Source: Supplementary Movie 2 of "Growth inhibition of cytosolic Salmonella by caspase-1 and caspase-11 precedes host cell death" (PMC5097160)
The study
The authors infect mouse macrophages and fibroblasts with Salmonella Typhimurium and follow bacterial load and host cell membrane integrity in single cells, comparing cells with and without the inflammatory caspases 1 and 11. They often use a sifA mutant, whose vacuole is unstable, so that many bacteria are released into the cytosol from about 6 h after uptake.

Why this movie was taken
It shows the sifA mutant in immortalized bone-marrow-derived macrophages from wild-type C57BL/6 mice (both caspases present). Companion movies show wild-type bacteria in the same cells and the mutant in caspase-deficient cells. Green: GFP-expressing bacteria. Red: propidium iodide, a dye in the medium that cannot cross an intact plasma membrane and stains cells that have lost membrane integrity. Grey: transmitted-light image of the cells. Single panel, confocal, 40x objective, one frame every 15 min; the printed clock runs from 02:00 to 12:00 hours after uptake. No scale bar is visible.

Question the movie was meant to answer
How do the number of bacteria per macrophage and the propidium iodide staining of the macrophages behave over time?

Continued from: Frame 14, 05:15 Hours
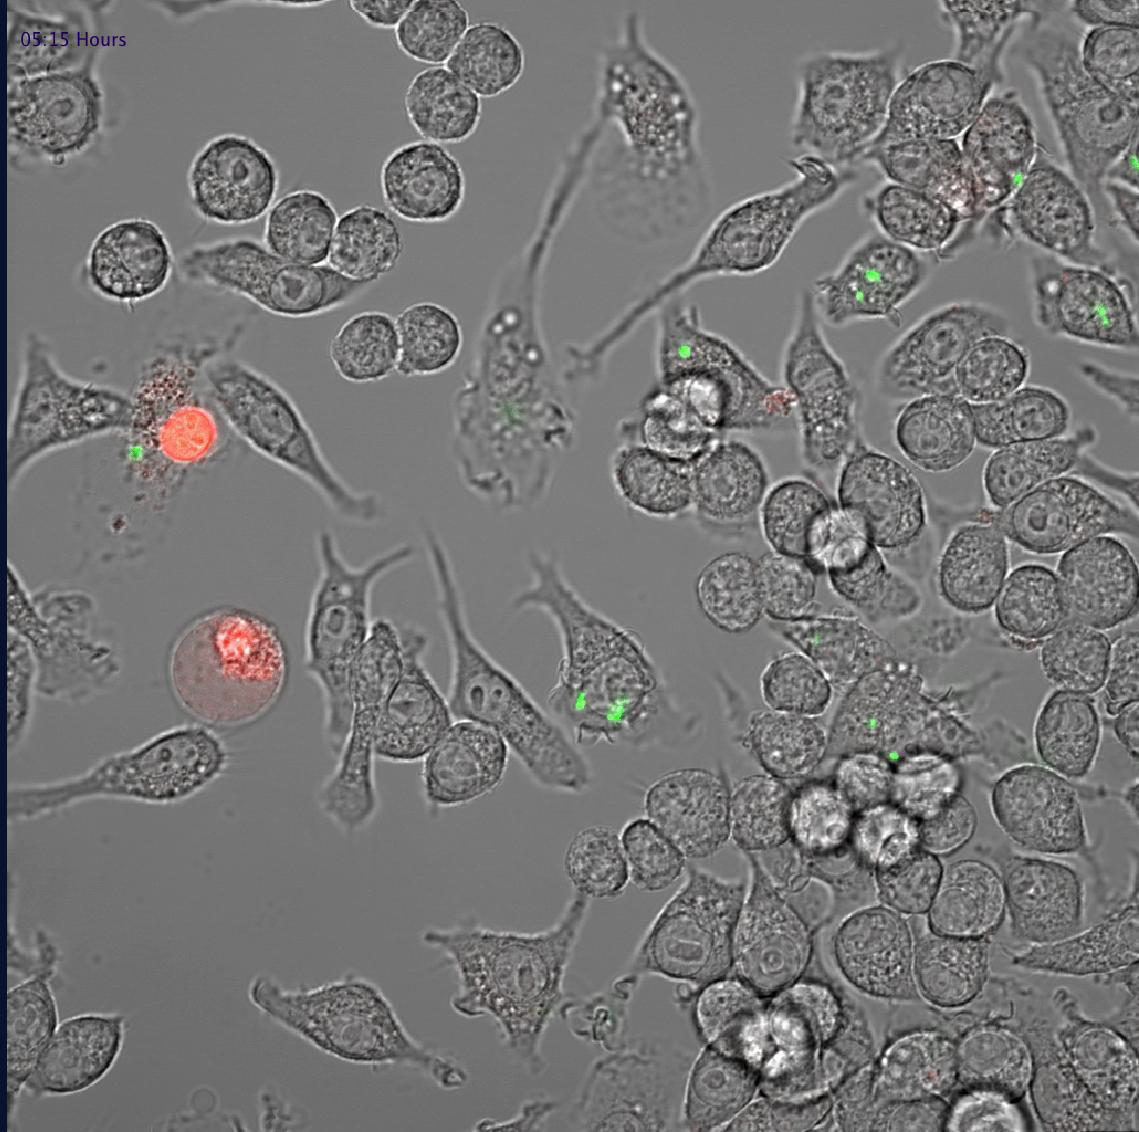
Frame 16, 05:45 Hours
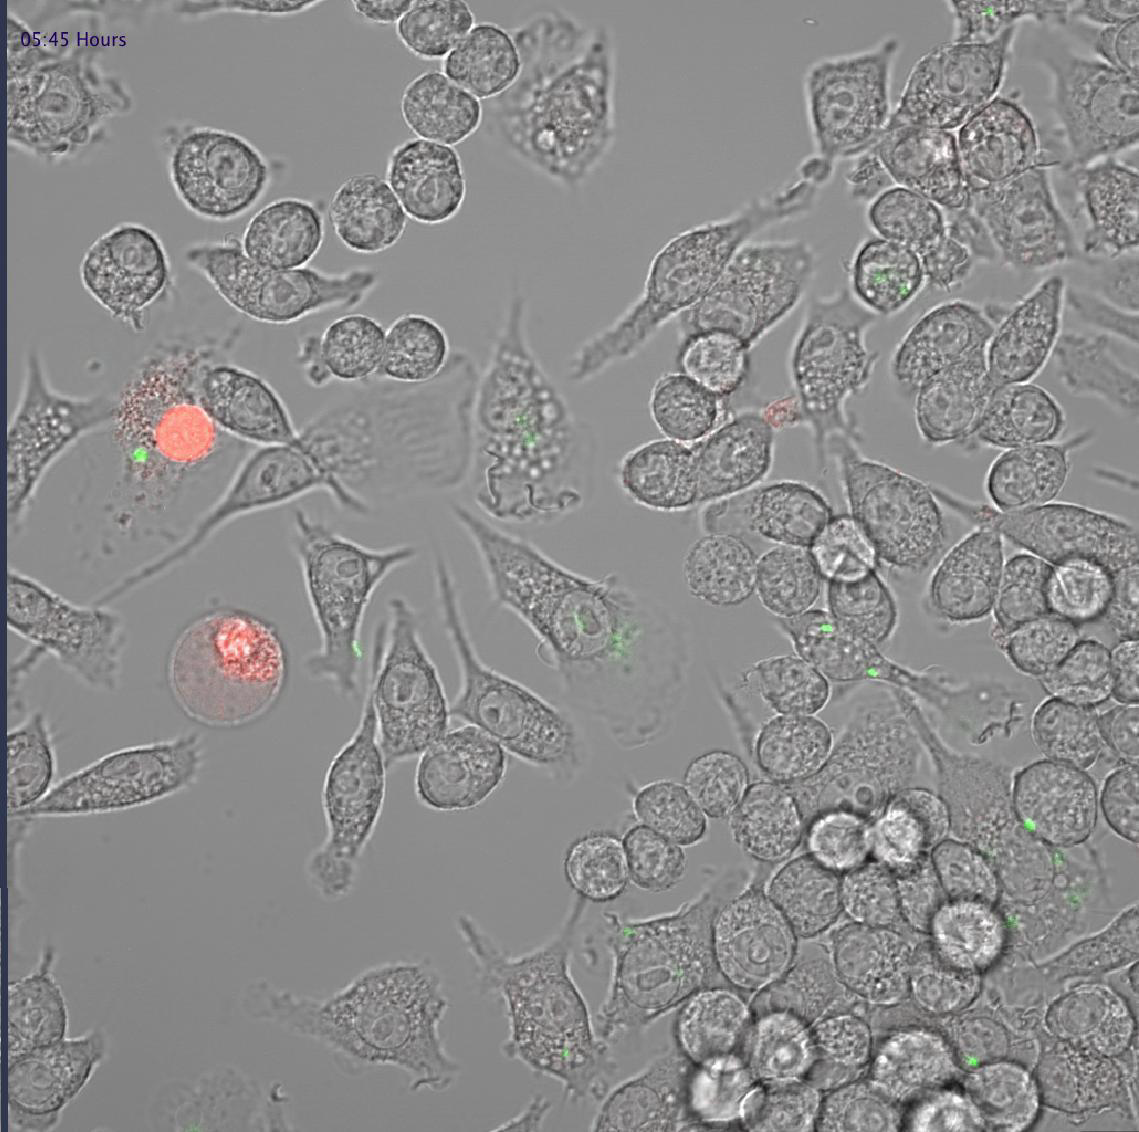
The sixth-hour window for vacuole escape is approaching, yet no additional macrophage becomes visibly permeable to propidium iodide. The traceable multi-focus host re-spreads and then extends a broad lamella. Its two GFP clusters disperse beside the nucleus by 05:30 and dim to a diffuse patch by 05:45. Redistribution as the cell flattens, plus loss of focus, explains this better than rapid killing, and also weakens the 05:15 clusters as evidence of replication. The host near the upper-right group rounds up again but keeps several foci. In the lower-right crowd, a very flat macrophage now appears to carry scattered, separate foci, although overlapping neighbours make ownership uncertain.

The two vacuolated daughters of the infected vacuole-rich host finally part: the thin bridge still joins them at 05:30 and is gone by 05:45, more than an hour after they became two cells. Faint GFP is visible in only one, so this division has probably left one sister with most or all of the bacteria. Only traces of dye remain at the upper-right corpse, through leakage, clearance or displacement from the section. The balloon is unchanged, and the flattened corpse keeps its nuclear dye and GFP focus.

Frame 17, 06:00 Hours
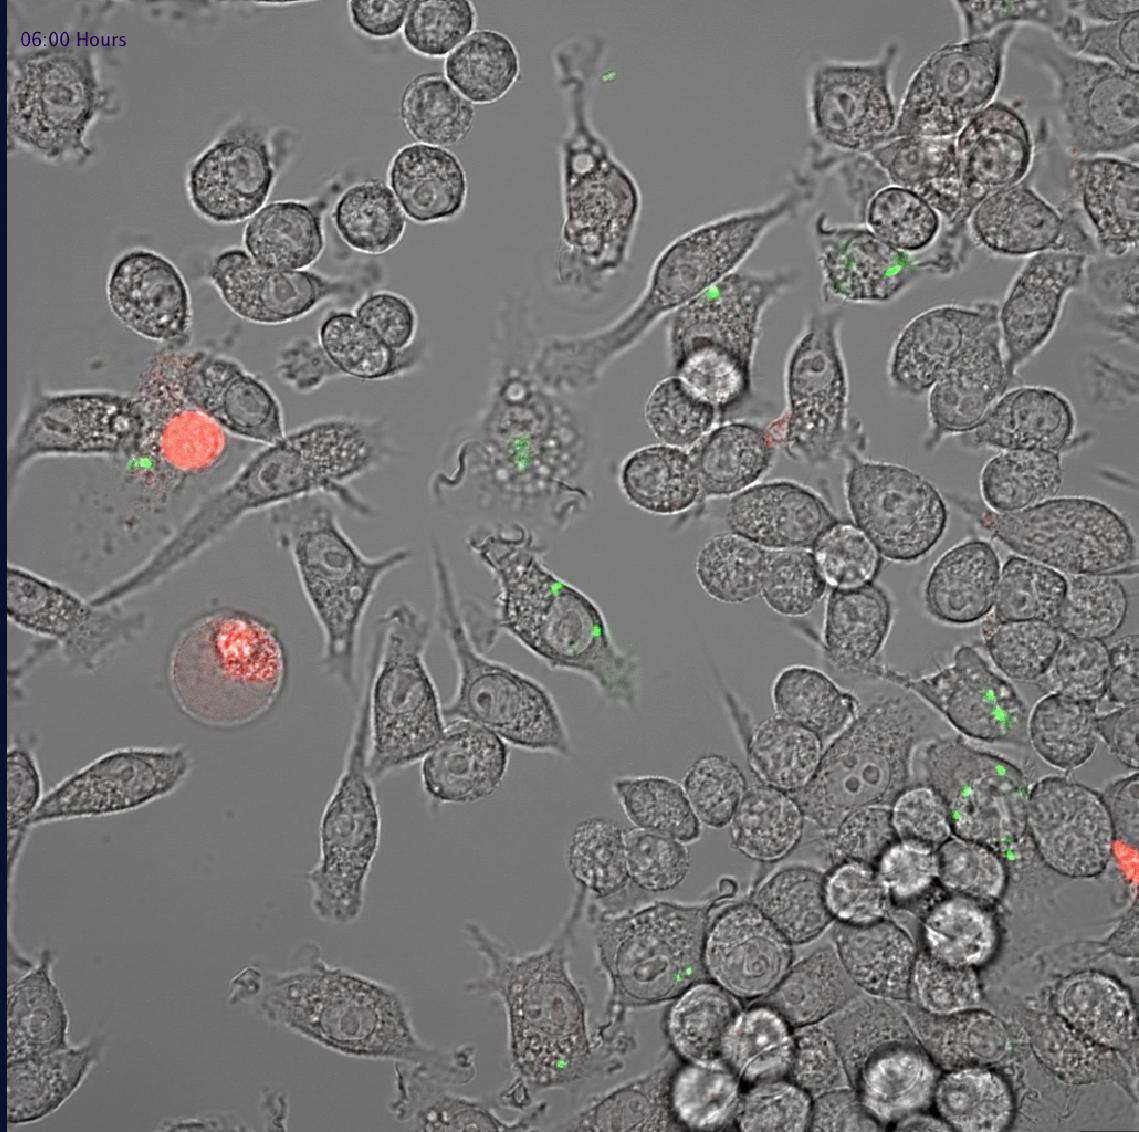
The infected macrophages enter the expected escape window with intact membranes: every host with visible bacteria still excludes propidium iodide. One new dye-positive cell, or part of one, appears at the right edge of the field. It shows no GFP, and it may have lysed there or moved into view.

The bacteria stand out better mainly because their hosts contract and thicken. The traceable multi-focus host retracts its lamella, and two bright foci reappear near its nucleus, so the dimming at 05:45 was not killing. In the lower-right crowd, the flat macrophage draws together with at least four foci around its nucleus. The rounded neighbour beside it is now clear of GFP, which settles the doubtful ownership. Just above, the tapered host with two foci has probably pulled its body along its leading process and now holds a brighter cluster. Replication could contribute, but gathering of bacteria and better focus explain it equally well.

The balloon remains unchanged, while a vacuolated neighbour now presses against the flattened corpse.

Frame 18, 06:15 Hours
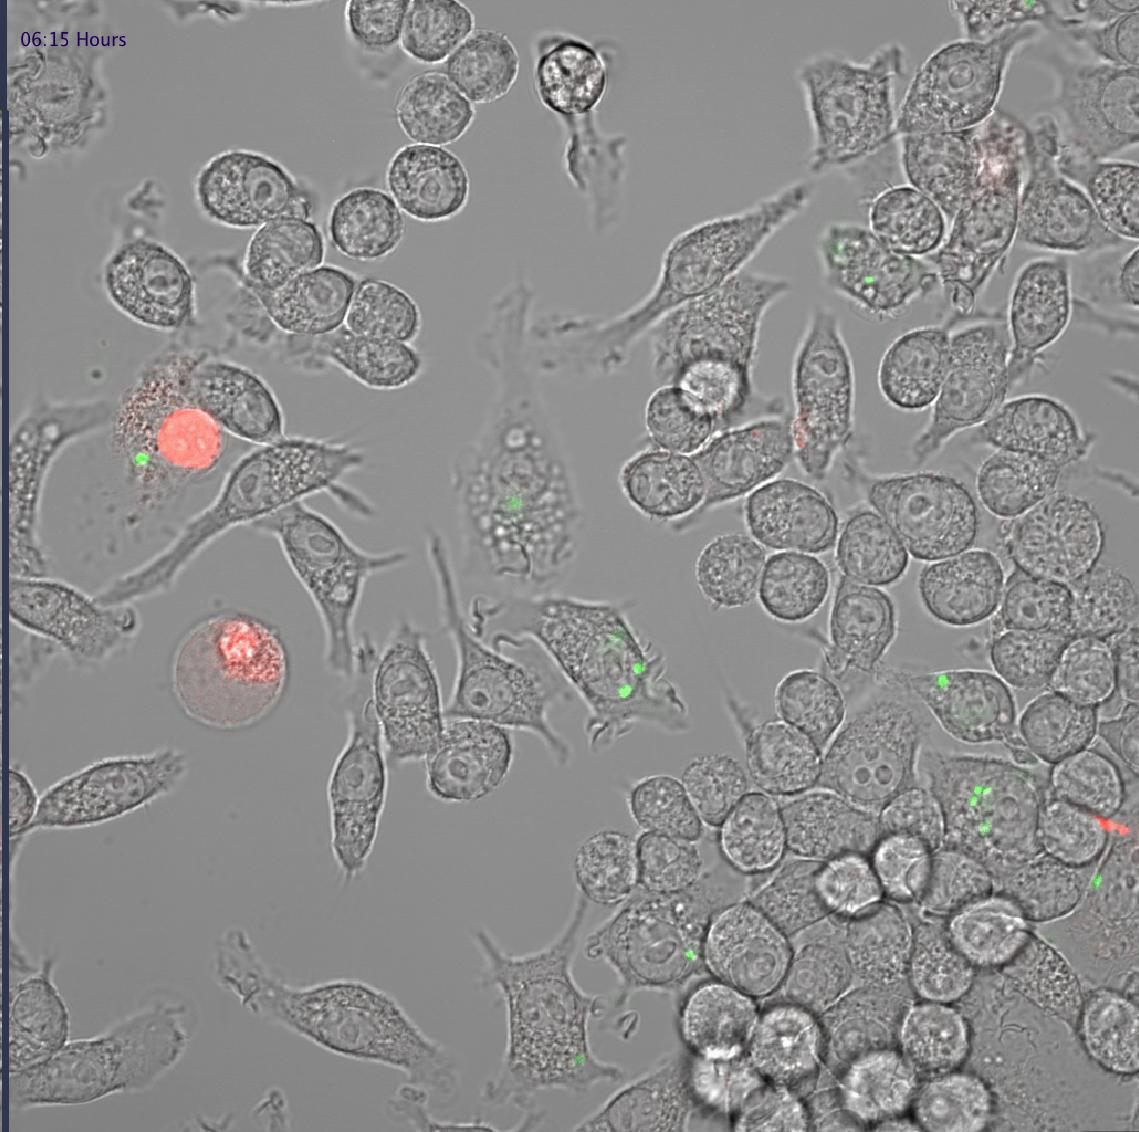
The infected macrophages still keep their membranes closed just past 6 h. The vacuolated sister without visible bacteria, elongated and crawling at 06:00, has pulled itself into a small, refractile, bubbly sphere near its former tip, trailing a thin remnant. It excludes propidium iodide, so it has not lysed; motile macrophages can contract like this reversibly, and shape alone cannot separate that from early apoptosis or the prelude to pyroptosis. The GFP focus that lay beside its tip is no longer visible, so engulfment is possible but unproven.

Bacterial load shows no common trend. The traceable multi-focus host holds a brighter cluster and extra faint foci, compatible with replication, while the tapered host's cluster is reduced to one main focus, and the flat host's four foci gather on one side of its nucleus.

At the right edge, the dye-positive material is squeezed to a sliver between living cells. A flat cell below it carries faint, granular dye and a GFP focus, perhaps a leaking host or one covered by debris.

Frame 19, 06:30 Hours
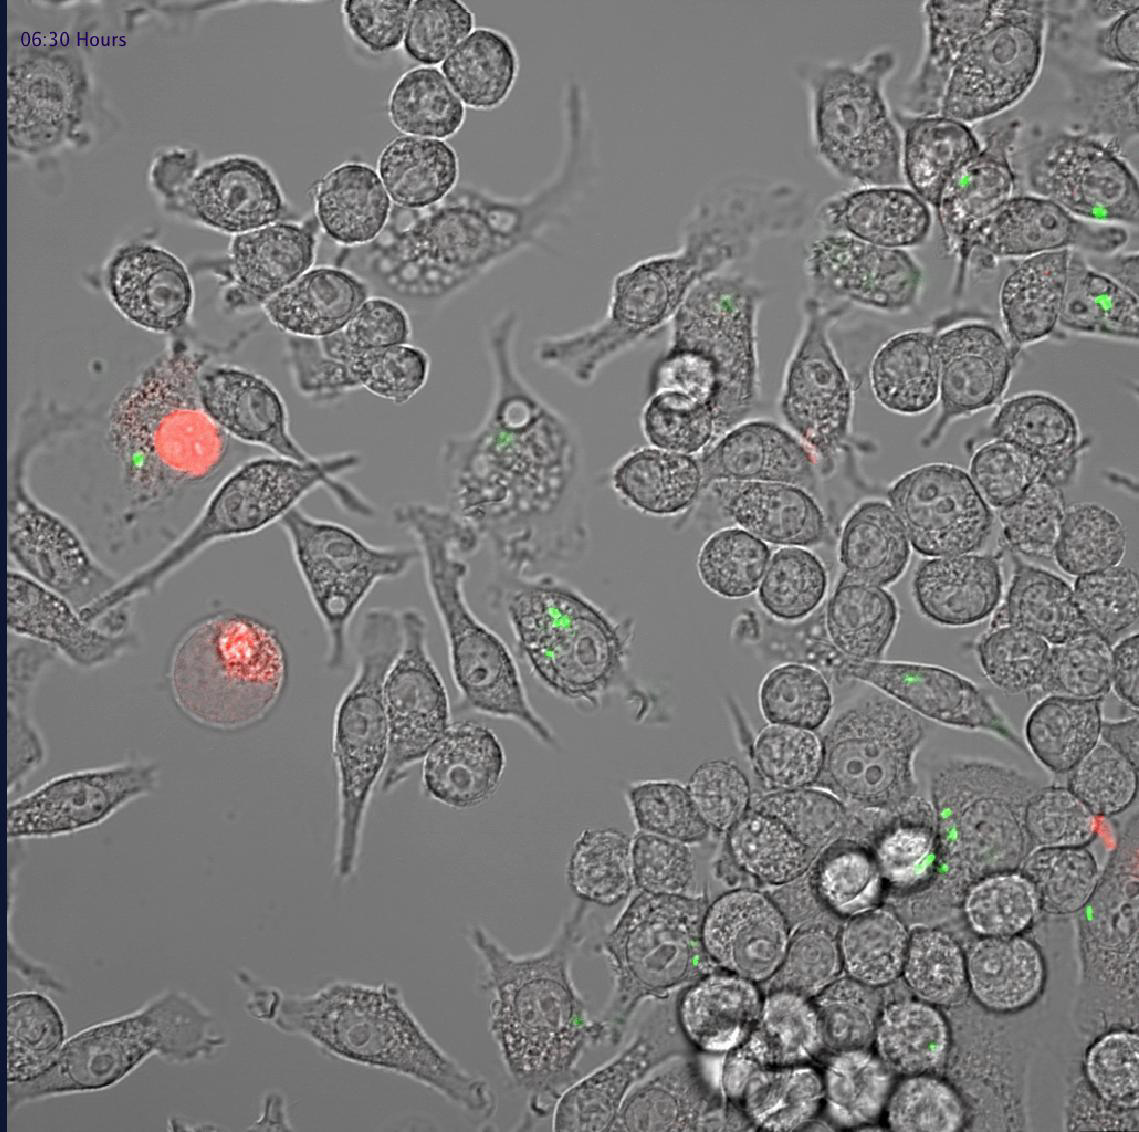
The vacuolated macrophage that had contracted to a compact sphere re-spreads: what is almost certainly the same dye-free cell lies flattened against the nearby chain of cells, trailing a long process toward its former position. Its rounding was therefore a reversible contraction, not dying.

Infected macrophages otherwise keep their membranes intact. The tapered host stretches into a spindle with one elongated focus and faint GFP at its far tip, while the flat host's bacteria shift to its margin as four or five separate foci, some overlapping rounded neighbours. The multi-focus host rounds up around a compact cluster. Several hosts near the upper-right corpse now show bright foci, but these cells moved too far to separate growth from entry into view. Replication remains plausible, not established.

The upper-right corpse shows almost no dye, through clearance or because neighbours have moved it out of the section. The flattened corpse's nucleus, now rounder, has grown by about a third since 05:00, so its chromatin is probably starting to loosen. At the right edge, diffuse dye appears in or over the flat cell with a GFP focus, making a leaking host more likely, though overlap remains possible.

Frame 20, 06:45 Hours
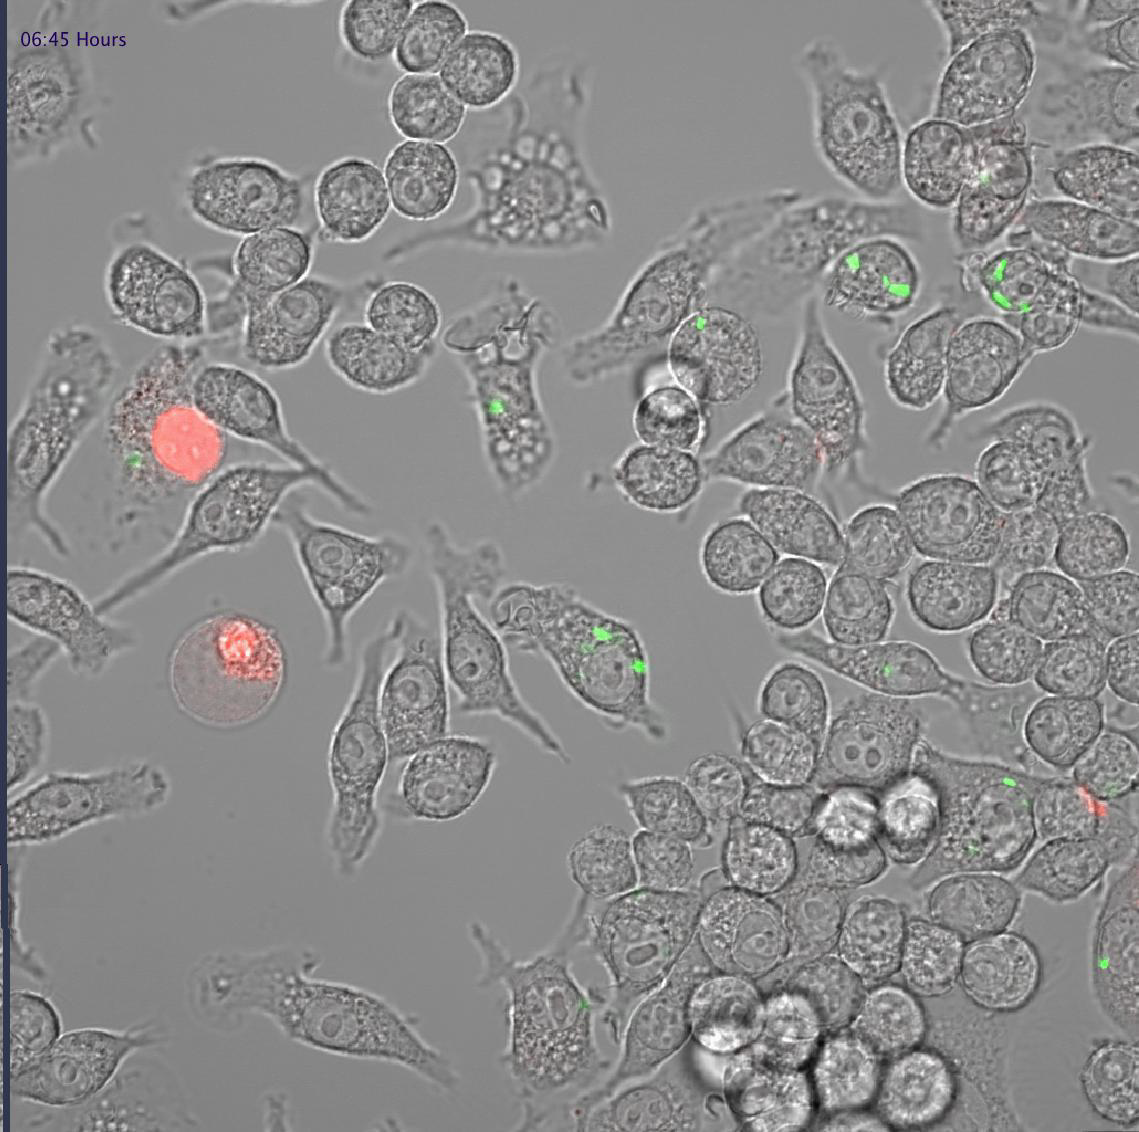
Infected macrophages are still holding their bacteria behind intact membranes, and two now carry the clearest loads near the upper-right corpse. One host that was spread with only faint GFP has probably rounded up, leaving retraction fibres, around several bright rod-like clusters; its neighbour holds a crescent of them. Both exclude propidium iodide. This timing suits replication after vacuole escape, but rounding also gathers bacteria into the optical plane, and the neighbour's identity is uncertain.

Elsewhere load does not rise together. The multi-focus host re-extends, with its bacteria split into two bright clusters, whereas the flat host shows one bright rod and faint signal beside its nucleus, and the tapered host's focus dims. An infected cell above the centre becomes spherical with no clear nucleus, possibly entering mitosis.

The vacuolated macrophage crawls away on a broad lamella. The flattened corpse's nucleus goes on swelling, now more than half again its 05:00 area, without losing its smooth outline. At the right edge, the flat host draws in its margin without bright nuclear staining, which weakens the case for a leaking host.

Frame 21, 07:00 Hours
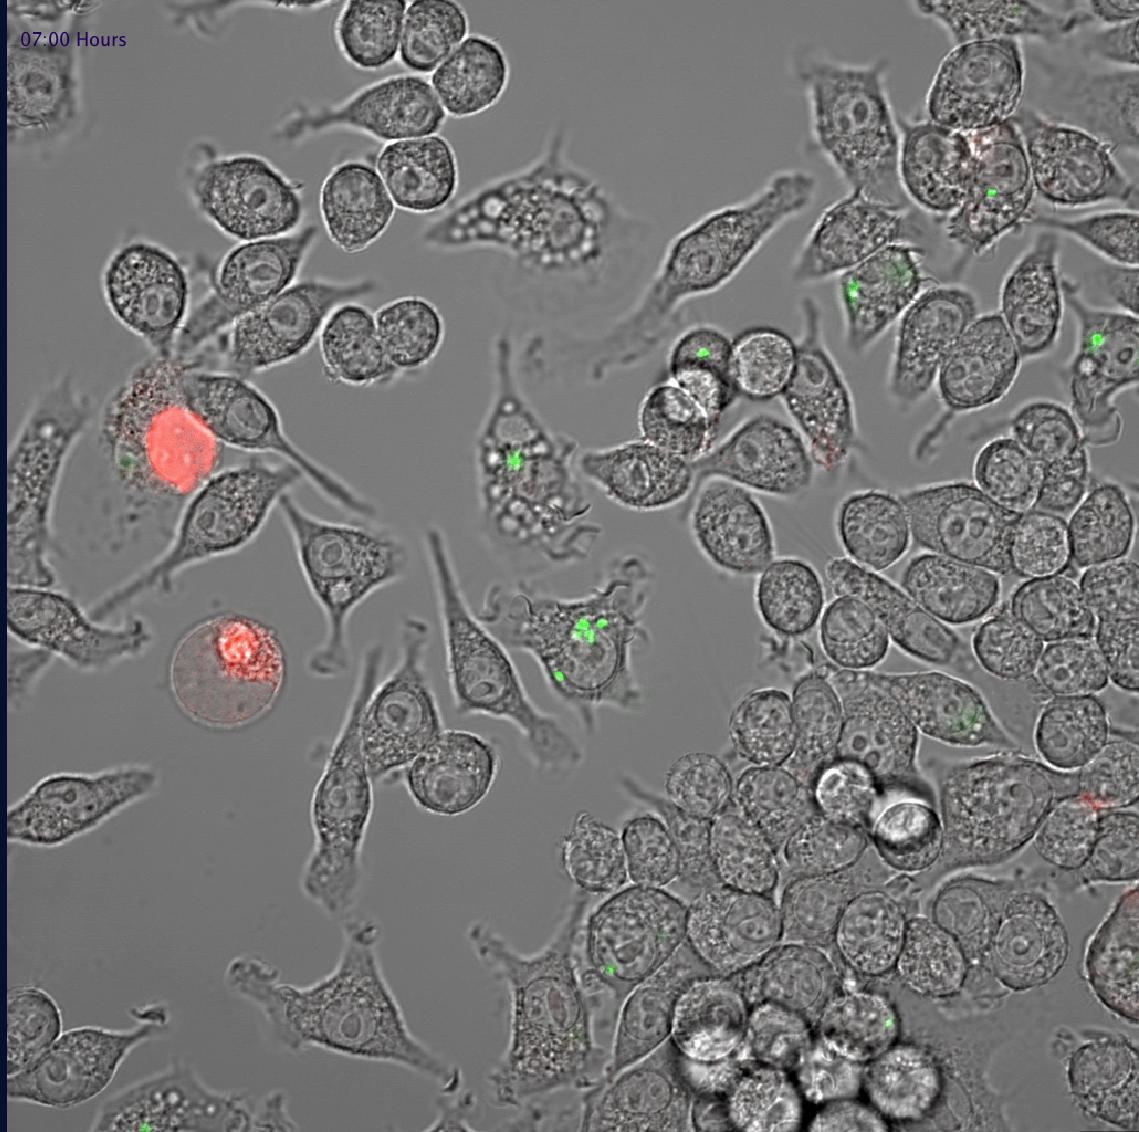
The infected macrophages pass 7 h with their membranes still closed: no host with visible bacteria newly fills with propidium iodide. The multi-focus host spreads a ruffled margin, and its bacteria now resolve into about five foci beside the nucleus plus one at the edge. Because this cell is flattening rather than rounding up, replication gains some support, though clusters separating or coming into focus could also raise the count.

The infected sphere above the centre is replaced by two smaller touching cells, which supports the suspected mitosis; visible bacteria go to only one probable daughter, diluting load without killing.

Other hosts show less GFP. The rounded host near the upper-right corpse tapers and keeps one bright focus with diffuse signal. Its neighbour's crescent is gone, perhaps carried off by a nearby cell with a single focus, so the high loads at 06:45 partly reflected rounding. The flat host contracts with no visible foci; defocus is likely, but bacterial loss is possible.

